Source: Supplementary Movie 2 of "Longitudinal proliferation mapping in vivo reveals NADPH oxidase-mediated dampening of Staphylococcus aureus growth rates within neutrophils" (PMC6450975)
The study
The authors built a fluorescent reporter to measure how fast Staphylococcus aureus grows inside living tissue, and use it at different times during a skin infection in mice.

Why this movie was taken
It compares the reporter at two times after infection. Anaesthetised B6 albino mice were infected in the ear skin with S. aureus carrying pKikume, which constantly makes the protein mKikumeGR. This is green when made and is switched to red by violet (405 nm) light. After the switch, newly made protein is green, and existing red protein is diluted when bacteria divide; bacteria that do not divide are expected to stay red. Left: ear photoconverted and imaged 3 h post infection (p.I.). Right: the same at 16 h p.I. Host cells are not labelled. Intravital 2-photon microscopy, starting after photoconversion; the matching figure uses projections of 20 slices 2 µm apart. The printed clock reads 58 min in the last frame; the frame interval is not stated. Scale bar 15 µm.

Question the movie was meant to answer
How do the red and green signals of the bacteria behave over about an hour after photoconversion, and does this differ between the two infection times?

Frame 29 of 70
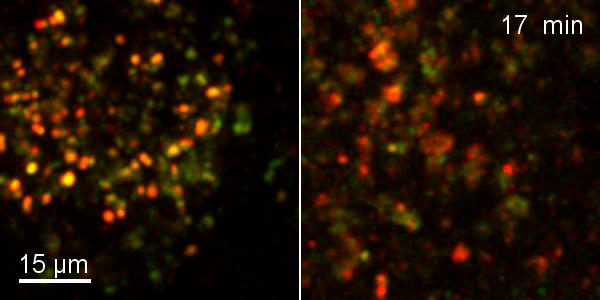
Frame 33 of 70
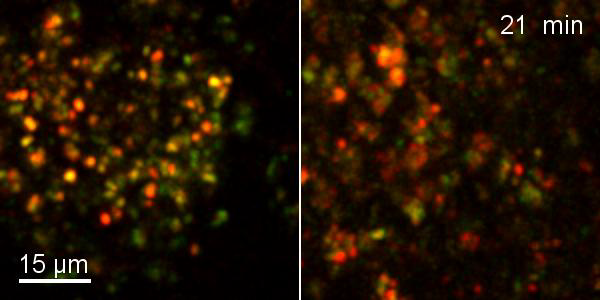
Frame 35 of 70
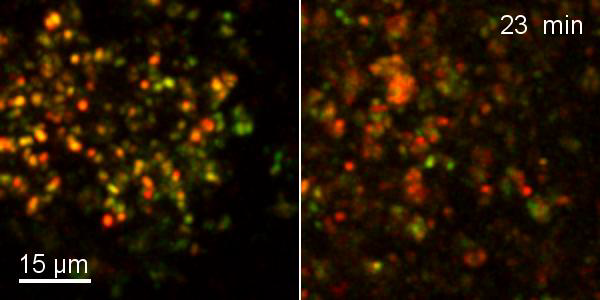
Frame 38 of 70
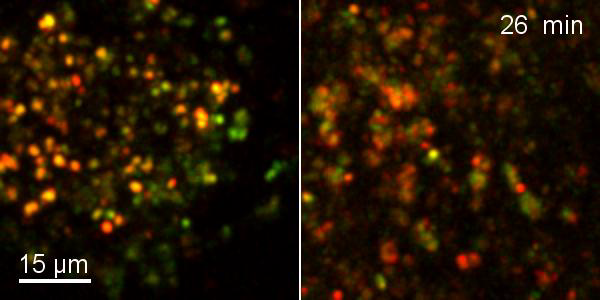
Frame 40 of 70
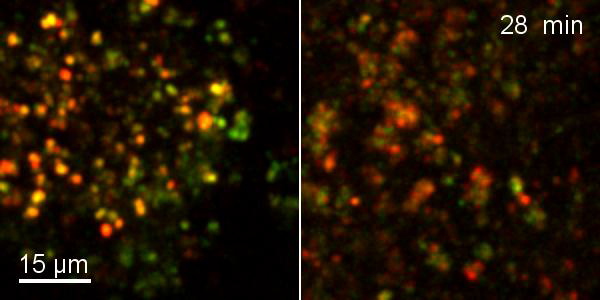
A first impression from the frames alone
A strongly converted coccus or tight pair resists the population shift for more than half an hour beside active neighbours. Seen: a strongly converted spot at the lower margin is recognisable from about frame 28 to 64 and keeps a low unconverted share, while fine unconverted-rich cocci build up within a few microns. Known: with this reporter, non-dividing bacteria are expected to stay converted. Inference: this may be a slow or non-growing, possibly antibiotic-tolerant, cell present as early as 3 h in a growing population. It could also be a dead coccus, or one whose unconverted form is selectively dimmed.

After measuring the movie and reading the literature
One red bacterium stays red beside greening neighbours
In mouse skin three hours after infection, one spot about the size of one bacterium or a tight pair stayed red for at least 36 minutes while the area within a few microns turned greener, as this reporter should show for a bacterium that is not dividing, although other bright spots in the same view also changed little.

S. aureus in this movie carries a protein that is green when made and was switched to red by violet light. A dividing bacterium dilutes its red and makes new green; one that does not divide should stay red. The first reader pointed to one red coccus or tight pair at the lower edge of the 3 h cluster.

What could not be tested comes first: viability, antibiotic tolerance, host-cell uptake and depth, because the movie is a projected, display-scaled video without host label.

The spot is there. It can be followed in every frame from 28 to 64, clock 16 to 52 min. The one large step matches a shift of the whole field, and an automatic tracker follows it too. Its green share is flat while the ring 2.9-5 um away goes from 0.38 to 0.53.

Red is clipped until about frame 63, which could hide a fall. Green is not clipped and does not rise, and a fit that allows for clipping gives a red peak of 308 early and 281 late. In culture, a dividing cell would have lost about half its red over this time. After frame 64 both colours dim with an unchanged share.

Two counts narrow the claim. In the same panel, 15 of 27 trackable spots do not green significantly either, and 4, this one included, stay flat below 0.30. So the spot is not exceptional, and clipping, focus or bleaching may flatten some tracks. In Supplementary Movie 1, 34 of 36 tracks green and only 1 is flat and red. The measure can therefore see greening, and a clearly flat red spot is rare there.

The best explanation is no or very slow division for 36 min (about 70%, inferred, n = 1). A dead or light-damaged coccus would look the same. About a fifth of bacteria are already inside neutrophils at 3 h (Fig. 5e), so uptake could be the cause.

The paper shows the behaviour in culture (Fig. 1b) and plots a high red/green tail at 60 min in tissue (Fig. S3b). It does not follow a single bacterium in tissue or comment on the slow minority at 3 h; its index takes the 80th percentile. Later work with the same reporter describes red, dormant-like S. aureus in macrophages, and non-replicating S. aureus are known in osteoblasts and under antibiotics. This is a modest single case of a known kind.

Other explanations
1. Dead or light-damaged coccus keeping stable red protein (about 35%, inside the 70%). 405 nm light was applied; no viability test in tissue.
2. Measurement limit (clipping, focus, bleaching, projection) hiding recovery (about 18%). For: red clipped until about frame 63; 15 of 27 tracks flat or falling; some lose green. Against: this spot's green is unclipped and neither rises nor falls, and fitted red is nearly constant to frame 64.
3. Different cocci occupying the place in turn (about 7%). For: red neighbours, z projection. Against: unbroken track, and the one jump matches field drift.
4. Green selectively dimmed by depth or in a phagosome (about 5%). At 3 h a median of roughly 20% of bacteria are inside neutrophils (Fig. 5e). Against: green cocci 2-5 um away brighten. A phagocyte could also be the cause of slow growth, as host cells are unlabelled.
5. Plasmid loss: division would still dilute red; does not fit near-flat red (inference).

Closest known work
PMC6450975 (source, opened), the nearest: same reporter and mouse model; red non-dividing cocci among greening ones in vitro (Fig. 1b) and a high red/green tail in vivo at 3 h (S3b). Left as new: one spot followed in tissue over time (n = 1).
PMC9600638 (opened, passages): same pKikume reporter; red, low-activity, dormant-like S. aureus in macrophages beside green active ones. Differs: cultured macrophages, flow cytometry.
PMC12478902 (opened, passages): non-replicating and replicating S. aureus in osteoblasts by live imaging. Differs: in vitro, dye dilution.
PMC7198484 (opened, passages): non-dividing intracellular persisters by GFP dilution. Differs: in vitro, with antibiotic.
PMC9952555 (search listing only): review of tolerant subpopulations.

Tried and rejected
Local-maximum tracking hopped at frame 32 and lost the spot at 43; replaced by drift-aware linking. Green share alone rejected as proof because red is clipped; unclipped green and clipped fits used. A first reading that several spots in two Movie 1 regions behave alike was rejected: with slopes, 34 of 36 tracks green and only 1 stays flat and red. The idea that this spot is exceptional in its own panel was rejected: 15 of 27 tracks do not green. Late red loss (frames 65-70) as a delayed division rejected as unproven: green falls too and fits are poor. No search result described single S. aureus staying converted in skin, a limited search.

